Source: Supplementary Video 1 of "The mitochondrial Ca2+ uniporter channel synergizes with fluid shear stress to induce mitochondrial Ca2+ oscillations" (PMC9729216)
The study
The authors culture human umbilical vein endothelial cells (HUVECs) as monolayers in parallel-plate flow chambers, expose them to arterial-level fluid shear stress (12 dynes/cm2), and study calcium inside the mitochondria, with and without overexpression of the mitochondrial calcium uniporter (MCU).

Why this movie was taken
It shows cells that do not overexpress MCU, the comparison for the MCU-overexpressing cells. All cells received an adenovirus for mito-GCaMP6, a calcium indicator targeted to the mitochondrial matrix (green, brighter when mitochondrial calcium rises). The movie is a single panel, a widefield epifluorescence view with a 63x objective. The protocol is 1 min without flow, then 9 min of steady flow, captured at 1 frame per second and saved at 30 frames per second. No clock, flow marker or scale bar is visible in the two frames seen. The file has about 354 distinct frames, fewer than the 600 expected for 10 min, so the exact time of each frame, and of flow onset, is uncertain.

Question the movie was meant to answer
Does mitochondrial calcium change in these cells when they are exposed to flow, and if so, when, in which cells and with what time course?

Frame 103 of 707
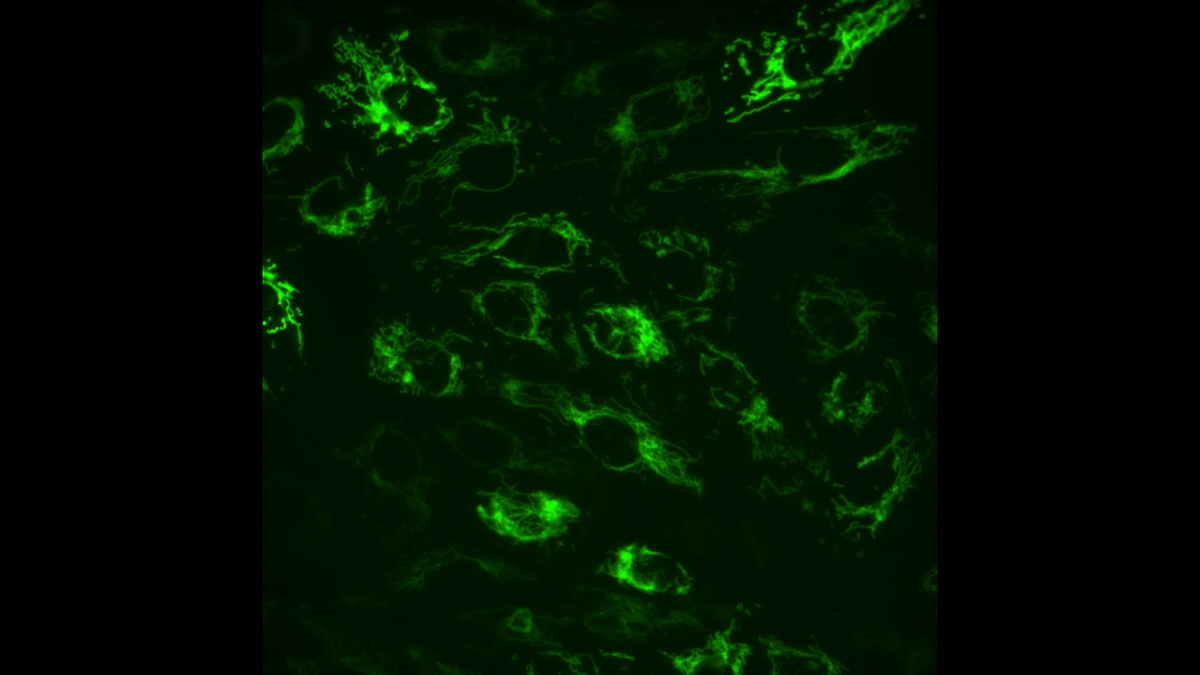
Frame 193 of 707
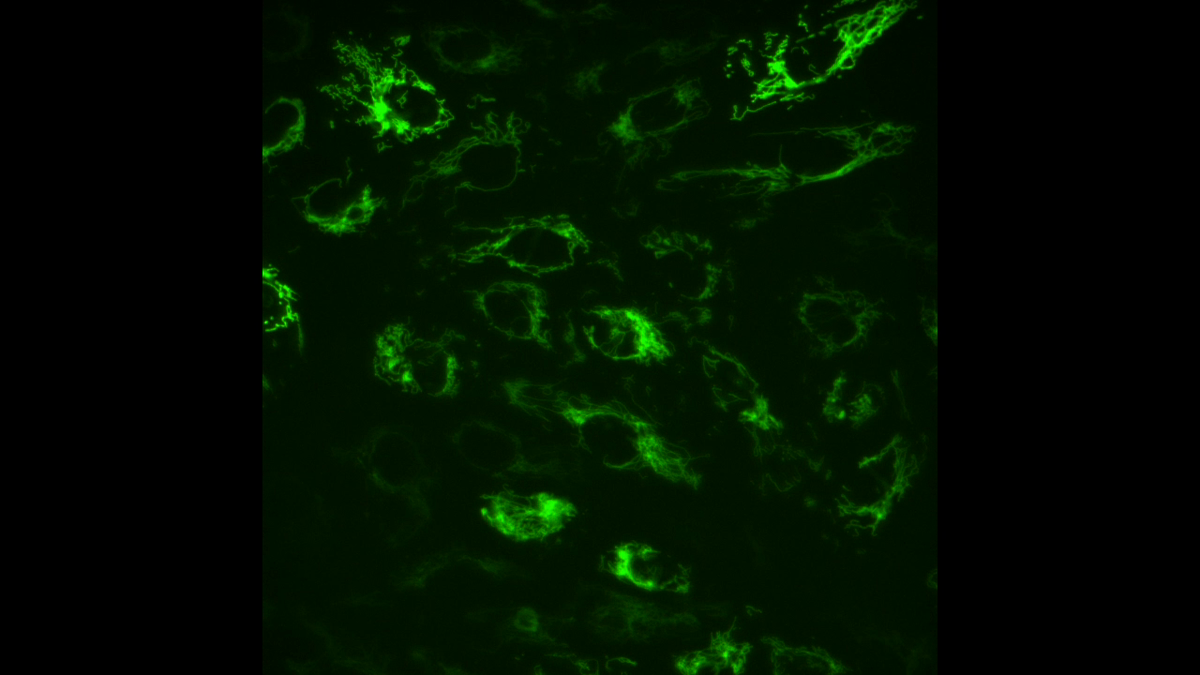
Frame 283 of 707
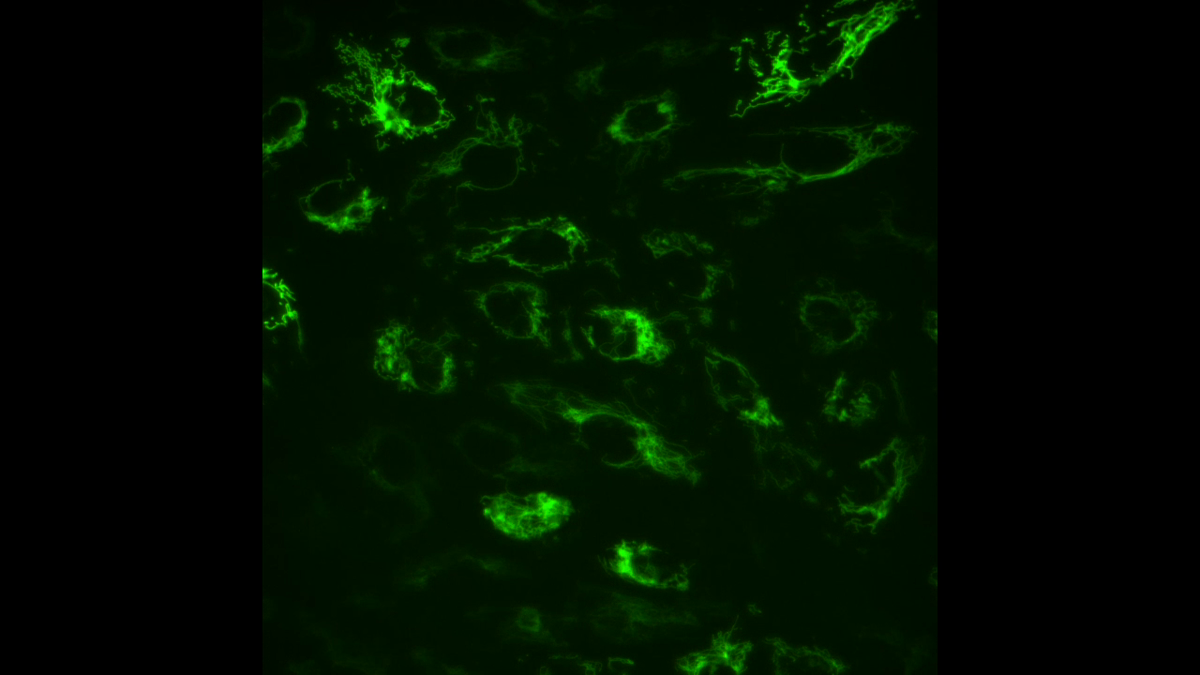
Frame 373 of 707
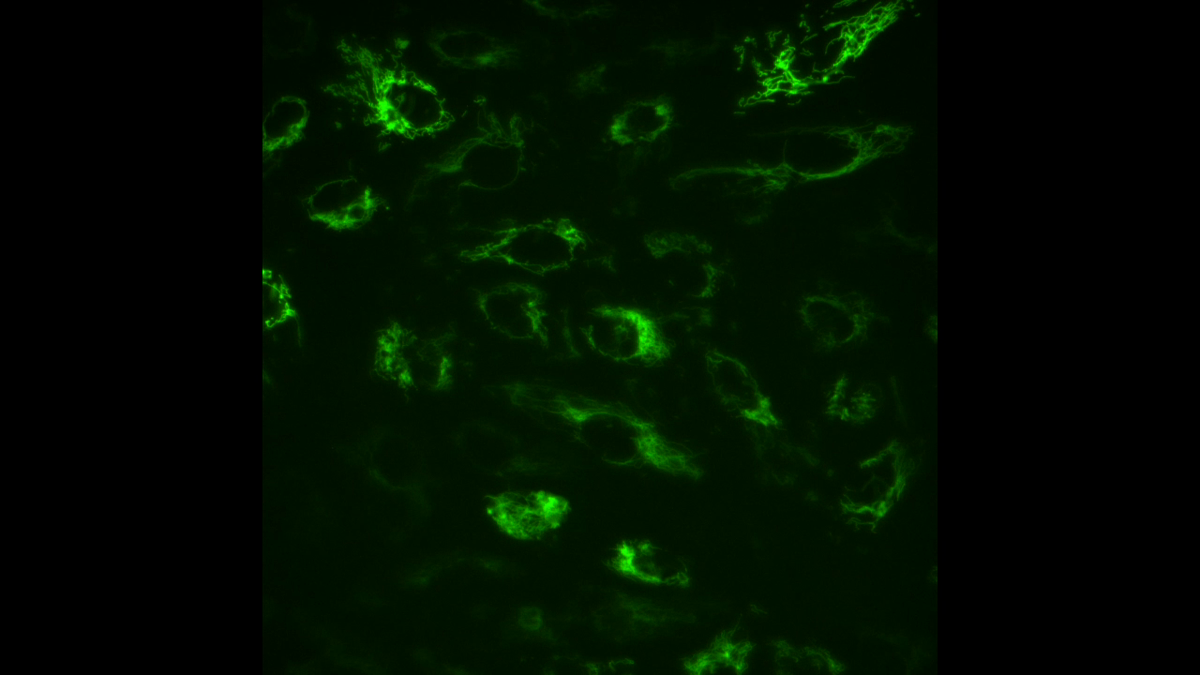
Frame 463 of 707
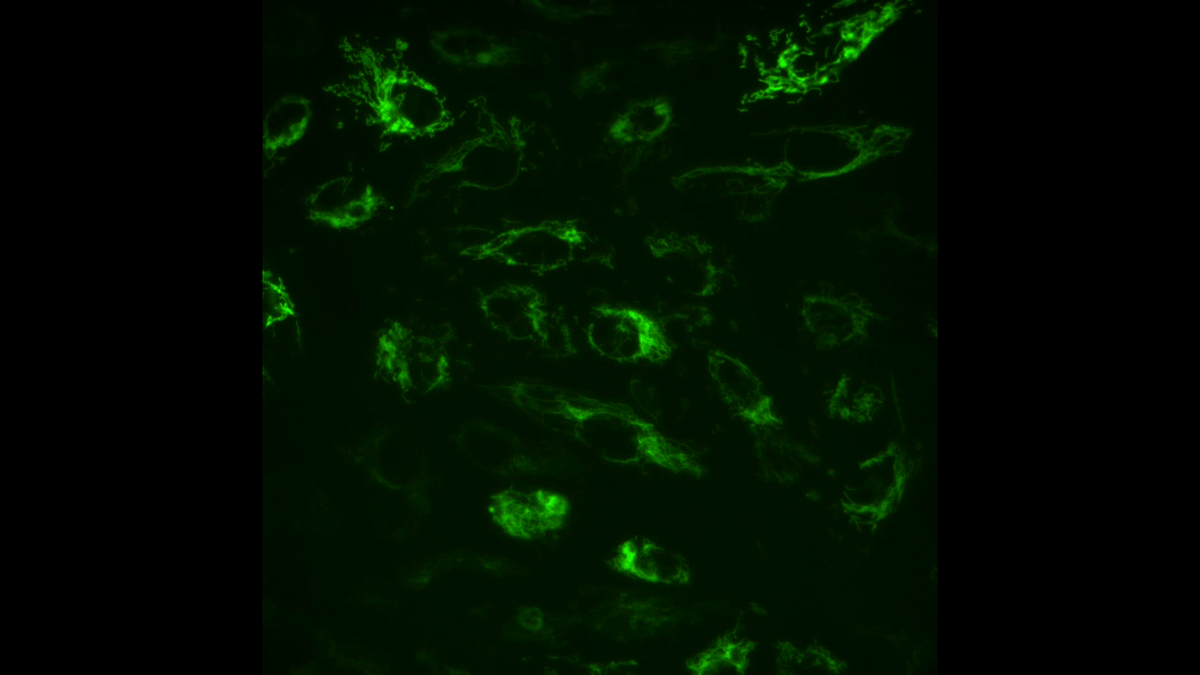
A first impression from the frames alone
Mitochondrial bundle flashes as one unit while the cluster across the nucleus stays nearly silent, then flashes alone. Seen: the bundle's tubules brighten together by about a tenth for a few seconds and fall back, most clearly near frames 115, 145 and 307. The cluster barely changes during these flashes, then brightens by about 6% on its own near frame 511. Established: mito-GCaMP6 responds to matrix calcium but also to pH, and matrix alkalinization flashes can spread through connected mitochondria. Inference: this may be subcellular compartmentation of excitable mitochondrial networks in cells with only native MCU. A cell-averaged analysis would dilute it. The main alternative is that bundle and cluster belong to two adjacent cells.

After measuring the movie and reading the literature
Half a cell's mitochondria flash together, briefly
In one of 21 blood-vessel lining cells examined under flow, the mitochondria on one side of the nucleus repeatedly brightened together by about 4 to 12% for a second or two while those on the other side did not, a regional kind of flash that the paper already describes, mainly in cells with extra calcium uniporter.

What cannot be tested comes first: there is no membrane label, pH control or no-flow movie, so neither the cell identity nor the cause of these flashes is shown.

Endothelial cells carrying a mitochondrial calcium indicator jump in brightness when flow starts at frame 61. The first reader saw a mitochondrial bundle in the bright upper-right cell flicker as a unit while the cluster across the nucleus did not.

That part is real. After background correction the bundle has nine events above five times its noise, the largest +11.8% at frame 115 and +10.7% at 307, and no dips. In nine of nine the cluster stays below twice its own noise at that sample. At frame 115 the change stops at a sharp border beside the nucleus. Position does not shift at the two large events. Against it: the train from 145 follows a small stage step, six of the nine events are only 3.7 to 5.3%, and a window scan finds other places with jumps as large, mostly with dips that suggest motion.

The second half fails as worded. At frame 511 only part of the cluster brightens, once, and part of a distant cell brightens in the same frame.

How common is it? In 21 cells split into halves, eight show any event and six a one-sided one; with the sign inverted none do. Only this cell has three or more one-sided events. The repeating territory is therefore one cell of 21.

Bundle and cluster border one nucleus-shaped hole, share a thin bridge and later look continuous. I infer one cell, about 75%, but the bundle leaves the frame and the border lies at a gap between tubules. The likeliest event is the regional transient that the paper itself describes. The MCU-overexpression movie has many more flashes, some one-sided: 450 large blobs against 22 here, although 90 negative blobs there warn that not all are flashes. Calcium, pH and local release are not separated.

The paper already reports regional transients, missed by cell averages, in overexpressing cells, and one or two transients in about a fifth of untransduced cells. Fig. 1C shows faint control spikes; Fig. 4 adds only control baselines and onset peaks. Averaging over this cell halves its flash but does not hide it. Clustered flashes are known elsewhere (PMC3981180; PMC2946926).

What is left is modest: in one control cell, one side of the nucleus fires repeatedly over about three minutes while the other stays silent.

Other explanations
1) Two adjacent cells: about 25%. For: sharp border at a gap, bundle runs off the top edge. Against: shared nucleus outline, bridge, later continuity. Cannot be settled without a membrane label.
2) Matrix alkalinization (pH) flash reported by GCaMP: about 25%, compatible with either cell layout. For: GCaMP is pH sensitive (established knowledge); pH flashes cover single mitochondria or large connected clusters (PMC3981180); TMRM dips accompany the paper's transients. Against: briefer than the ~20 s flashes of PMC2946926. Not testable with one green channel.
3) Local ER release or calcium entry on one side: cannot be separated from the best explanation.
4) Focus, motion or codec: under 5% for 115 and 307 (no shift, sign-inverted control 0 of 21 cells); about 25% as a contributor to 145; about 35% for 511. A ripple of about 9.5 file frames exists but is small.

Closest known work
Nearest, opened: PMC9729216 (source). Same: probe, cells, flow, regional transients, sparse control transients. Left as new: in 1 of 21 control cells the firing region is one side of the nucleus and repeats.
PMC3981180 (opened, passages): pH flashes in single mitochondria or large connected clusters; differs in signal (SypHer pH), and no flow in the passages read.
PMC2946926 (opened, passages): muscle flashes from arrays of mitochondria acting as units, ~20 s, ratiometric pericam; differs in cell, probe and duration.
Found in search, not opened: PMC2680654, PMC5331265, PMC5020656.

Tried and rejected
Percentile-background traces were noisy from 8-bit steps and were replaced. A tile scan in the main movie returned 117 hits with 374 positive and 86 negative samples, many from small moving objects or ripple, so I used large coherent blobs and a half-cell test with a sign-inverted control. A same-size window scan did not single out the bundle: in 142 windows, several others reached 11-16%, most with dips of -5 to -13% that point to motion. Rejected: cluster flashes alone as a unit at 511; my earlier wording that no other region changes at 115 and 307, since faint small patches exist. Before flow no bundle event, but only 29 samples.

